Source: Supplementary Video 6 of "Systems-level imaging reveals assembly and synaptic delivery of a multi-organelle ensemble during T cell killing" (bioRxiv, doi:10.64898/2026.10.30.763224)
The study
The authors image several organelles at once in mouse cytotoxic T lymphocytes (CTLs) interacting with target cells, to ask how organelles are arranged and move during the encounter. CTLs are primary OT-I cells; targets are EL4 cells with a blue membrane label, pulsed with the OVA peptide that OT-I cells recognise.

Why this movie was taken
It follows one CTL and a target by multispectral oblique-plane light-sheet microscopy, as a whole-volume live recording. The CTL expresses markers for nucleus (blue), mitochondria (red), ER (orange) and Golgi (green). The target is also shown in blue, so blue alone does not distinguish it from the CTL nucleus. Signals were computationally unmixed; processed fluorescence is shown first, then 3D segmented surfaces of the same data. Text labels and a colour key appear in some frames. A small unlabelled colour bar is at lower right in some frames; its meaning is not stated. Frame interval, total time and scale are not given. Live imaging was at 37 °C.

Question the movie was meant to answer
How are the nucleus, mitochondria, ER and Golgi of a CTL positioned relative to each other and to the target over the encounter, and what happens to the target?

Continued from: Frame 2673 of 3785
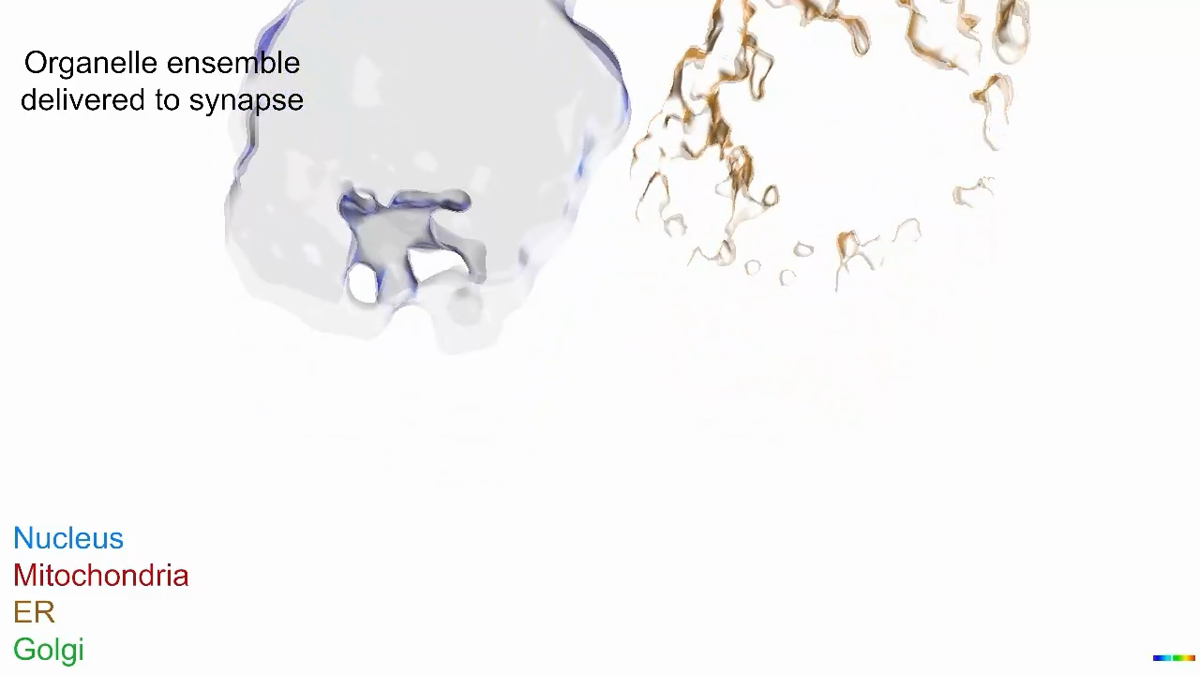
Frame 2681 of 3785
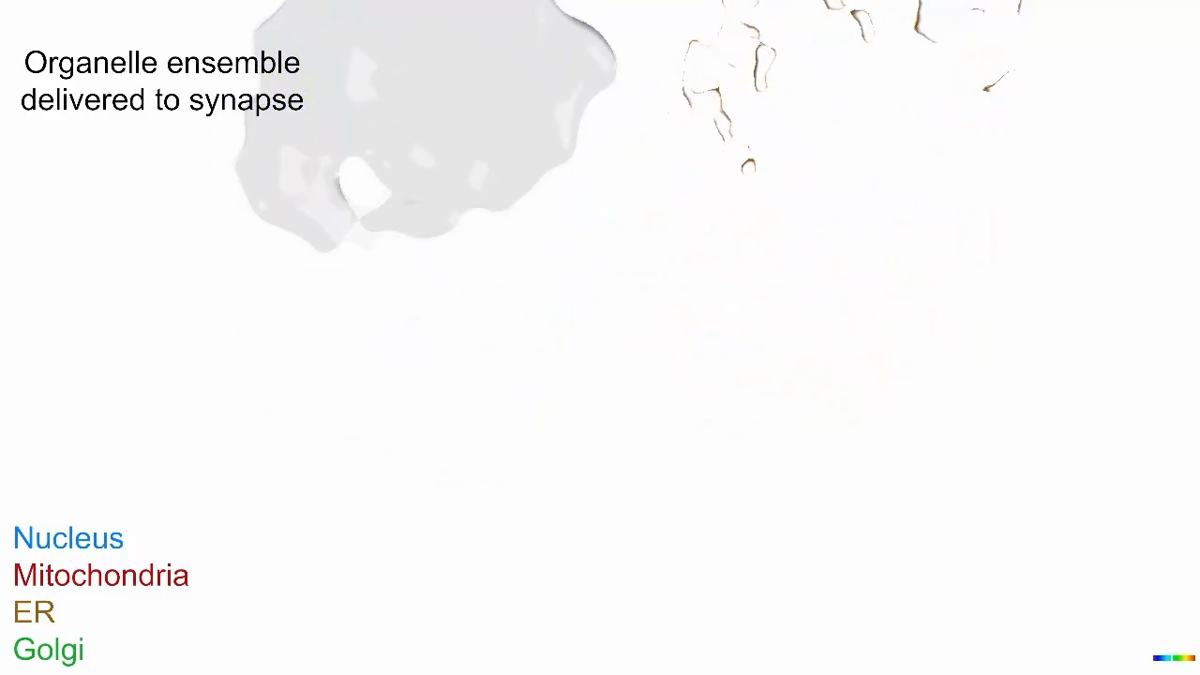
The CTL and target have not visibly changed. The cut has reached the outermost cap of the same volume, so the smaller target and the wider gap beside the CTL reflect two rounded surfaces curving apart, not apoptotic shrinkage or detachment.

In the CTL, only a few short ER strands remain, with no nucleus, Golgi or mitochondria. This extends the earlier finding that ER reaches the cell's periphery while the other organelles stay deeper. ER close to the plasma membrane is where, in other T cells, STIM1 opens Orai channels to sustain the calcium entry needed for killing, but such junctions cannot be resolved here.

The target's branched hollow has given way to a single hole through the remaining shell, almost meeting the cell margin. This favours an infold open to the outside over internalised membrane, although a segmentation gap where label is thin could look the same. A perforin pore would be far too small to appear this way, so the hole is not evidence of a lethal hit.

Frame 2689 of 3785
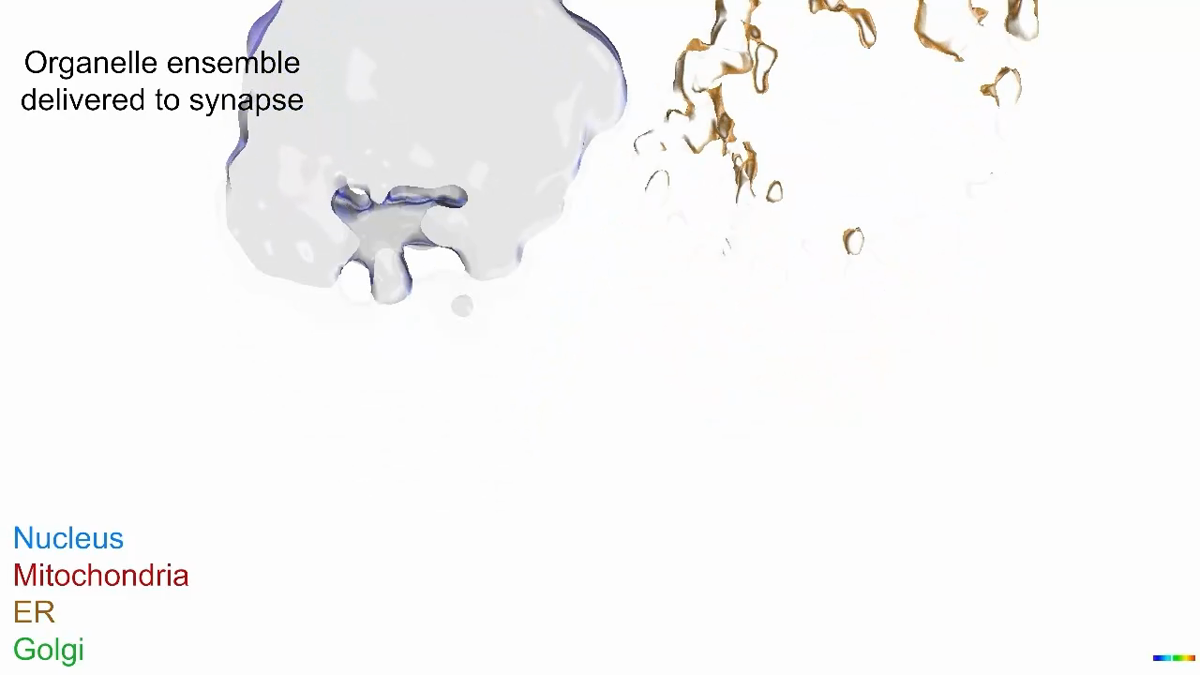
The CTL and target have not visibly changed. The cut has turned back into the same volume, so the fuller target and returning ER are re-exposed structures, not growth or recovery.

The target's hollow now looks like a branched recess that runs between rounded lobes and a finger-like projection to gaps at the cell margin. This strengthens the case for a surface infold over internalised membrane, probably folds or clustered blebs crowding against one another, although thin label could still break the segmented shell. A small disc just beyond the margin may be the cut tip of another bulge or a shed vesicle; one section cannot distinguish them, and neither would establish death.

In the CTL, short ER pieces widen into bent strands and loops, denser on the target-facing side, while nucleus, mitochondria and Golgi remain absent from this peripheral slice. That again places ER in the outer cytoplasm beyond the central organelle cluster. The isolated ring is probably a cut ER strand drawn as a hollow surface, not a swollen ER vesicle.

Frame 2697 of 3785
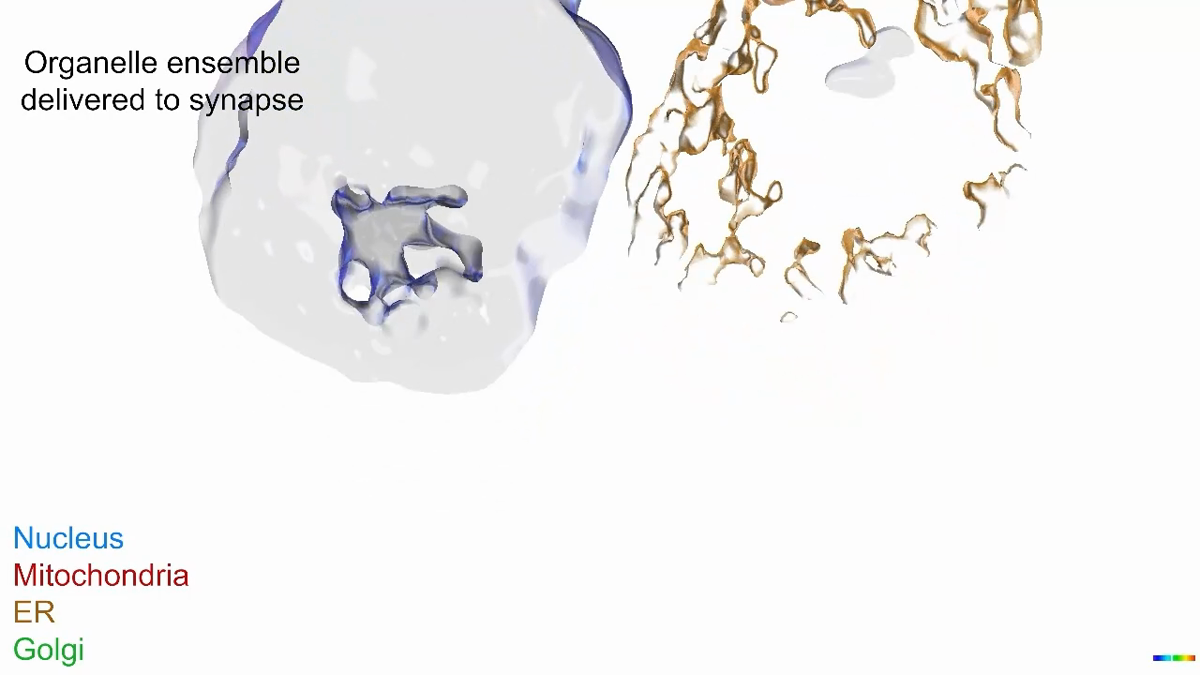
The CTL and target have not visibly changed; the cut is moving deeper into the same volume, so the fuller cells are re-exposed rather than growing.

In the CTL, the short peripheral ER pieces join into a shell of strands and loops around a cleared interior, where a small, two-lobed tip of the nucleus now appears. The shell is thicker and more branched on the target-facing side and sparse at the far edge. ER therefore wraps the nucleus with a gap in between at this level, while mitochondria and Golgi are still absent, as expected if they stay in the deeper cluster by the synapse.

In the target, the lobes and finger merge into one continuous body, and the separate disc is absorbed into it. The disc was therefore probably a cut bulge, not a shed vesicle. The recess is now ringed by the target but still has openings through its floor, consistent with an infold reaching the surface, although thin label could leave similar gaps. Nothing here indicates death.

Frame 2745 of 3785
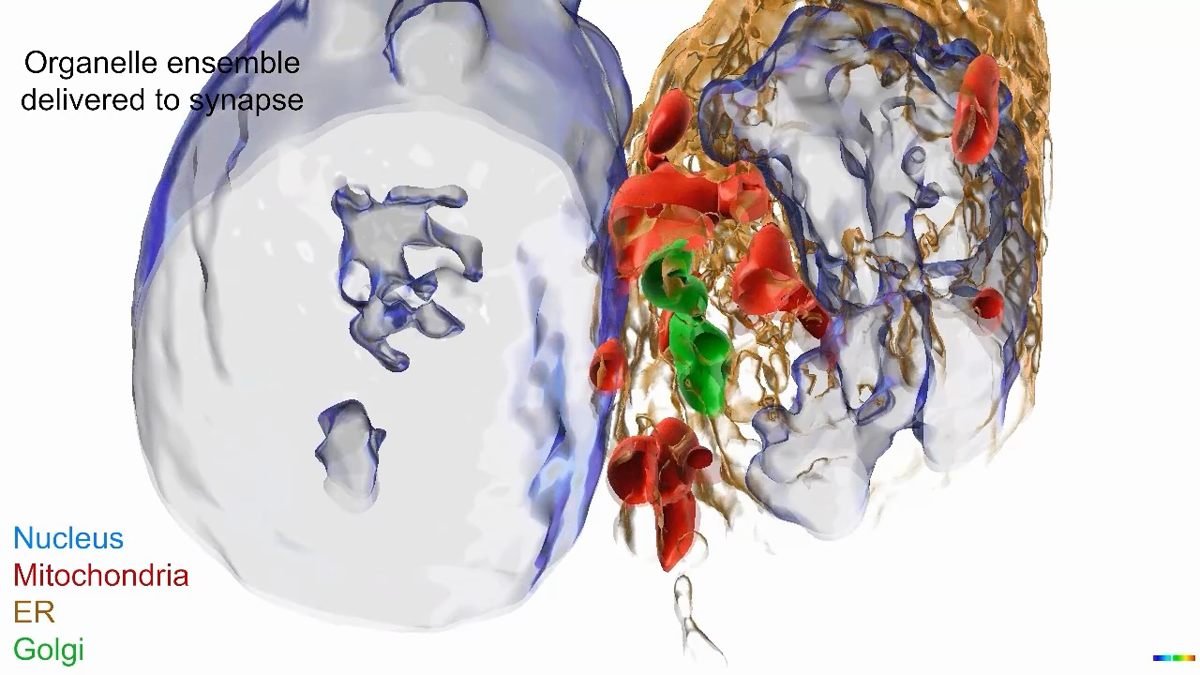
The CTL and target have not visibly changed; the cut has moved back into the central volume, so the returning organelles are re-exposed rather than recruited.

The CTL's cargo reappears in an order that confirms its layout. A mitochondrion near the contact comes first, then the Golgi right beside another, and finally a lobed Golgi chain flanked by mitochondria and threaded by ER. The group fills the space between target and nucleus, but mitochondria lie closest to the target and the Golgi slightly behind. Two mitochondria sit on the nucleus's far side, so delivery is not complete for every one.

The nucleus is deeply folded, with ER strands apparently entering its clefts and one mitochondrion tapering against it. Crowding or cytoskeletal force probably shapes these folds. The gap I described between ER and nucleus is therefore only local.

In the target, the second, smaller hollow seen before sectioning comes back into the cut, with no visible link to the first or to the margin, so an infold need not explain both. Internalised membrane or uneven label remains possible, and death is still not evident.

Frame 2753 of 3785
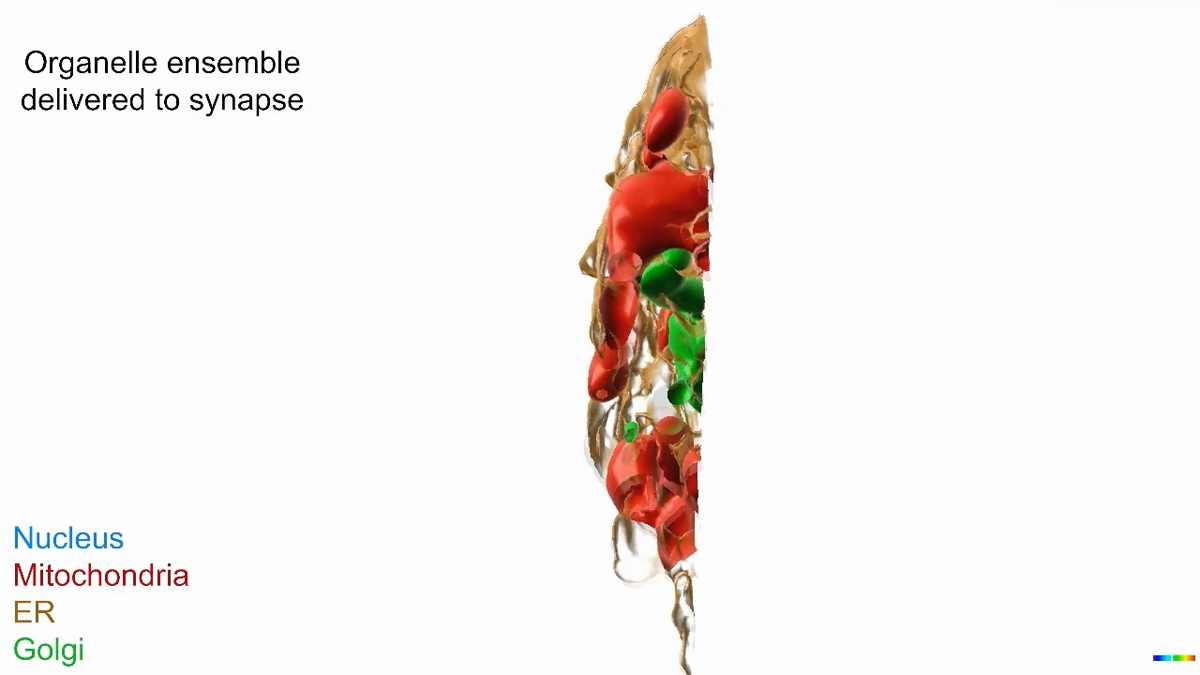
The CTL and target have not visibly changed. The target is now hidden and the CTL is cut roughly parallel to the contact, so the absent nucleus and far-side mitochondria have been cut away, not lost.

What remains is a thin slab of cytoplasm facing the target, and it is filled with the delivered organelles. One large mitochondrion, or several merged by segmentation, sits above the Golgi, others line the contact as a short column, and another group lies below. The Golgi chain runs along the inner side of the slab. A small Golgi piece sits apart among the lower mitochondria, perhaps a carrier or a ribbon fragment whose link is too faint to segment.

ER strands run outside the mitochondria along the target-facing edge. This refines my statement that mitochondria lie closest to the target: in places ER lies closer still. ER there could support calcium entry near the synapse, but secretion cannot be judged, and neither can the hidden target's fate.

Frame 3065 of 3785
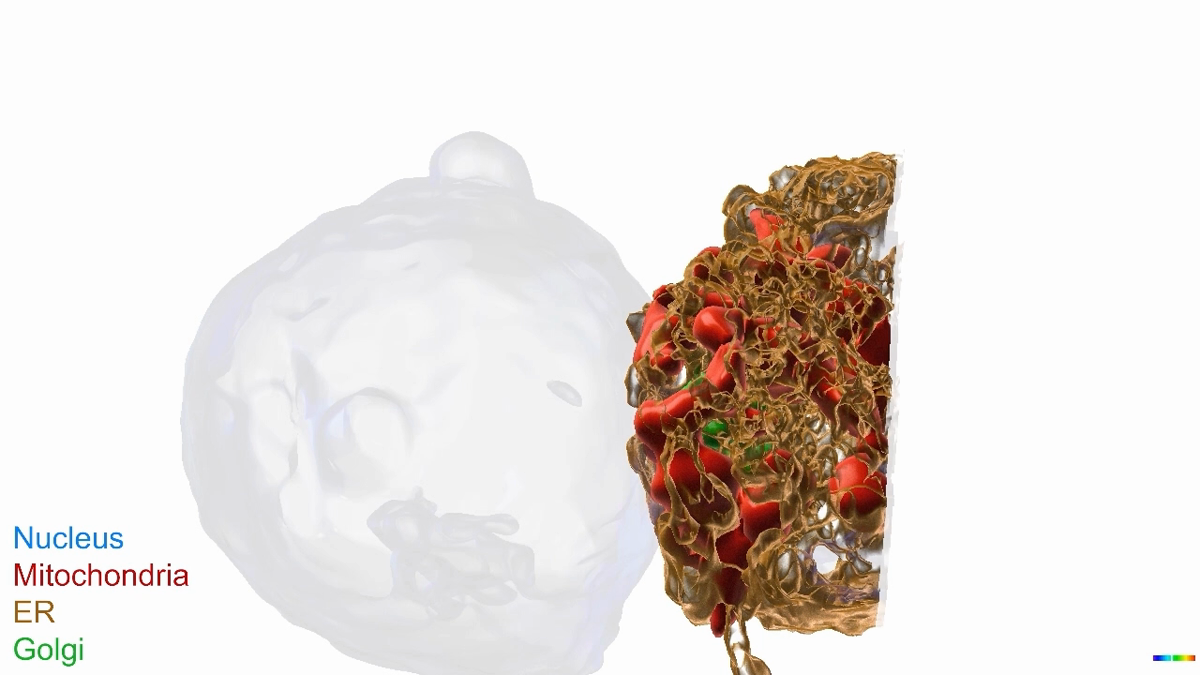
The CTL has delivered its organelles to the contact as a nest rather than a stack. Turning the synapse-side slab face-on shows mitochondria linked in a broad C around the Golgi, with a few isolated ones toward its open side. What I called a short column was therefore part of this arc seen on edge. The Golgi lies in several pieces inside it, crossed by one mitochondrion and threaded by ER, with a small rod-like piece still apart. Microtubules converging on a nearby centrosome probably gather the group, and surrounding mitochondria could supply ATP and buffer calcium around the secretory route.

With the target returning to view, the CTL's ER appears as a dense mesh with mitochondria showing through at the contact and the Golgi just behind. The mesh thickens gradually as more of the same cell's depth is restored, so it is not evidence of ER growth. The target, still fading in, keeps its large outline, one prominent rounded bulge and internal hollows, without evident fragmentation; killing remains unproven.

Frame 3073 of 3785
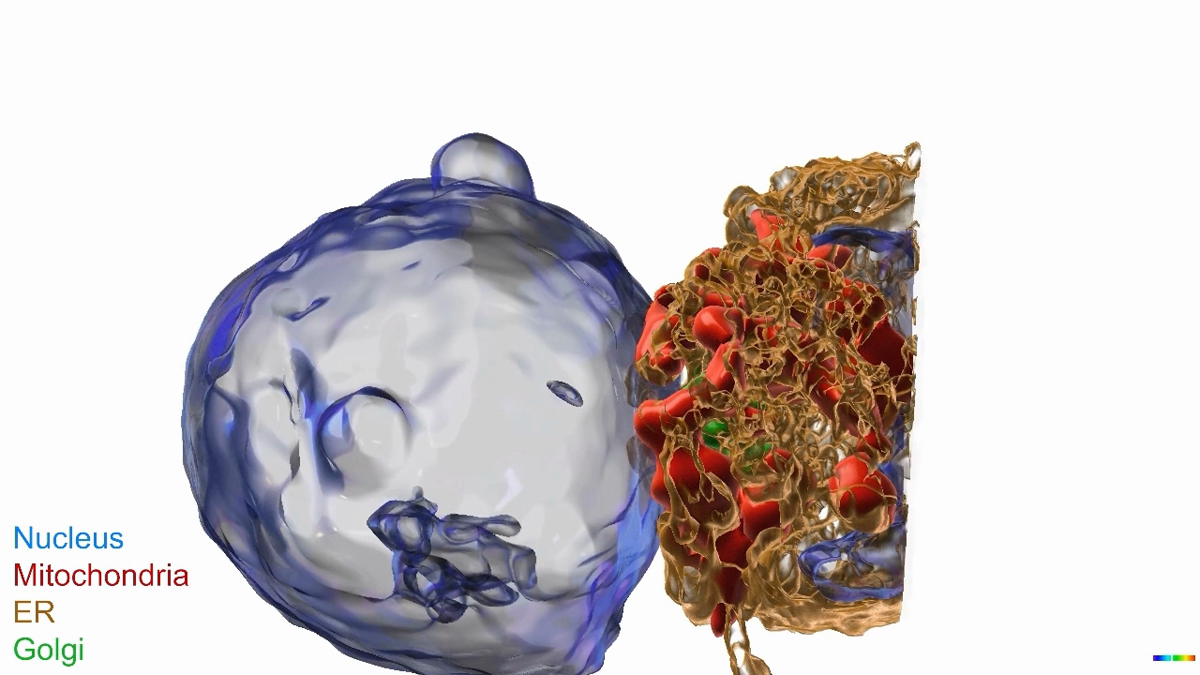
The CTL and target have not visibly changed. The target has finished returning to view and the cut is restoring more of the CTL, so the reappearing nucleus is uncovered, not moving.

The CTL's nucleus comes back first as two edges, above and below the organelle cluster on the side away from the target, while mitochondria and ER still fill the level between them. This supports a nucleus hollowed toward the synapse, with the delivered cluster seated partly in its concavity. Crowding around the centrosome or cytoskeletal force could press the nucleus into that shape, although two separate lobes would look similar in this partial cut.

The target's branched hollow now shows through the shell as a compact group of joined tubes and loops, apart from the rounder hollow. With no link to the margin evident here, internalised membrane regains some ground against my infold reading, but overlapping depths could hide an opening. The target remains whole with one prominent bulge, so killing is still unproven.

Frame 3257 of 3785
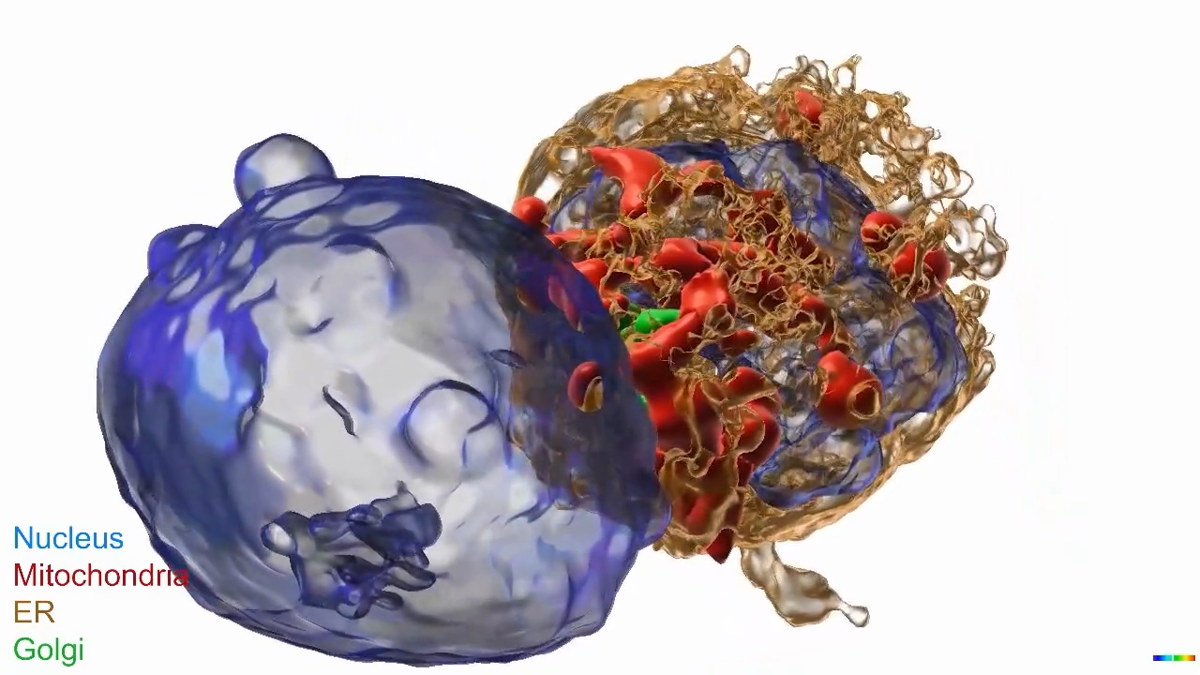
The CTL and target have not visibly changed: the cell is first restored whole, then opened along a different plane and turned, so the thinning ER is cut away rather than lost.

The opened CTL shows its nucleus curving around the back of the delivered organelles as one lobed body that appears continuous. This favours the hollowed nucleus over two separate lobes. The Golgi and most mitochondria sit in its mouth, facing the target, while a few rounded mitochondria lie over the nucleus or in its clefts, apparently left out of the delivery. The ring on one of these is probably its cut end rather than swelling.

Near the contact's edge, the CTL still extends the thin, ER-containing process, without evident mitochondria or Golgi. No such process was visible when the compact cell began turning its organelles, so it is more likely a new protrusion formed at the contact than a leftover of the uropod.

The target's second bulge comes into view with the turn and need not be new. Mitochondria seen through its margin are probably CTL organelles behind it. Killing remains unproven.

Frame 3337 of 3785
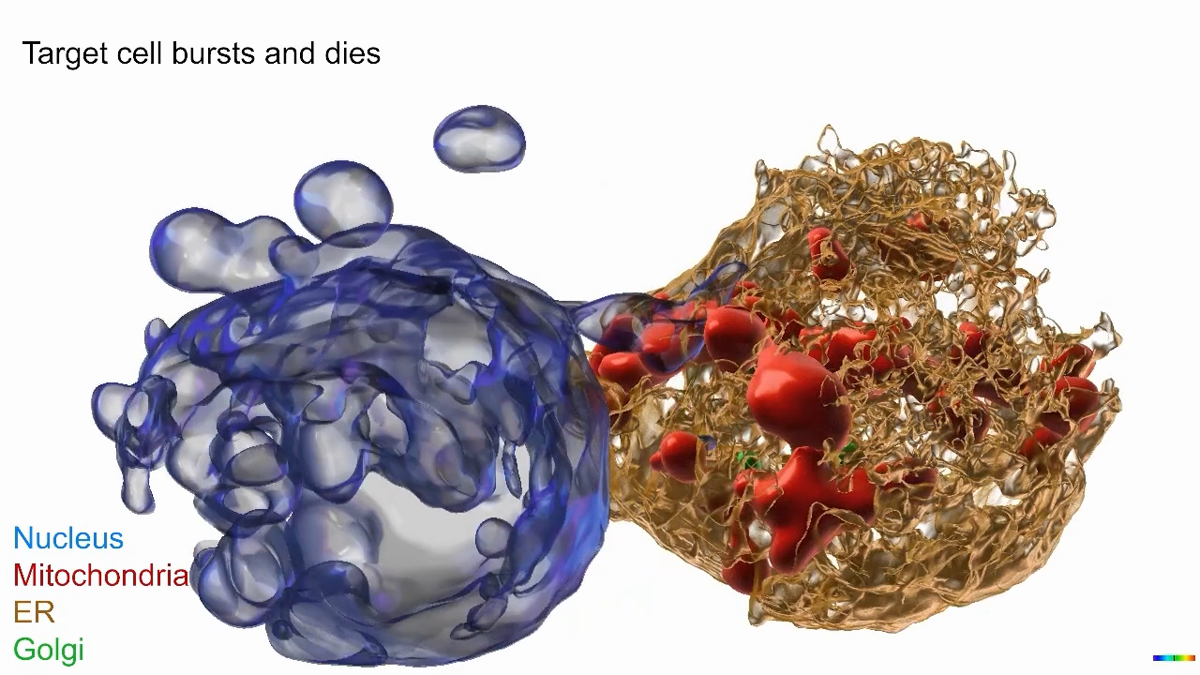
The target is now dying, and the change falls between two consecutive states. In the first, it is still one whole, rounded cell with a few bulges and several separate hollows, some near the contact, while the CTL holds a curved piece of Golgi among mitochondria close to that contact and its nucleus lies behind. In the next, the target's membrane has broken into crowded, hollow lobes with large gaps, and several rounded vesicles lie apart from it. The authors label this as bursting. This resolves my doubt about killing, although the jump hides how fast it happened. Perforin and granzymes from the CTL are the probable cause: granzyme-activated caspases are known to drive blebbing, and membrane pores can let water in until the cell ruptures. Neither protein is marked, so the route of death stays open.

The CTL survives as an intact cell, its ER mesh continuous and mitochondria still reaching the contact. The two cells now meet at a narrower, indented junction, perhaps because the CTL is starting to let go. A strand over the CTL's mitochondria is probably stretched target membrane, though the CTL nucleus shares that label. Only specks of Golgi show and no nuclear outline is drawn; a gap in the segmentation is a likelier reason than loss in an otherwise intact cell.

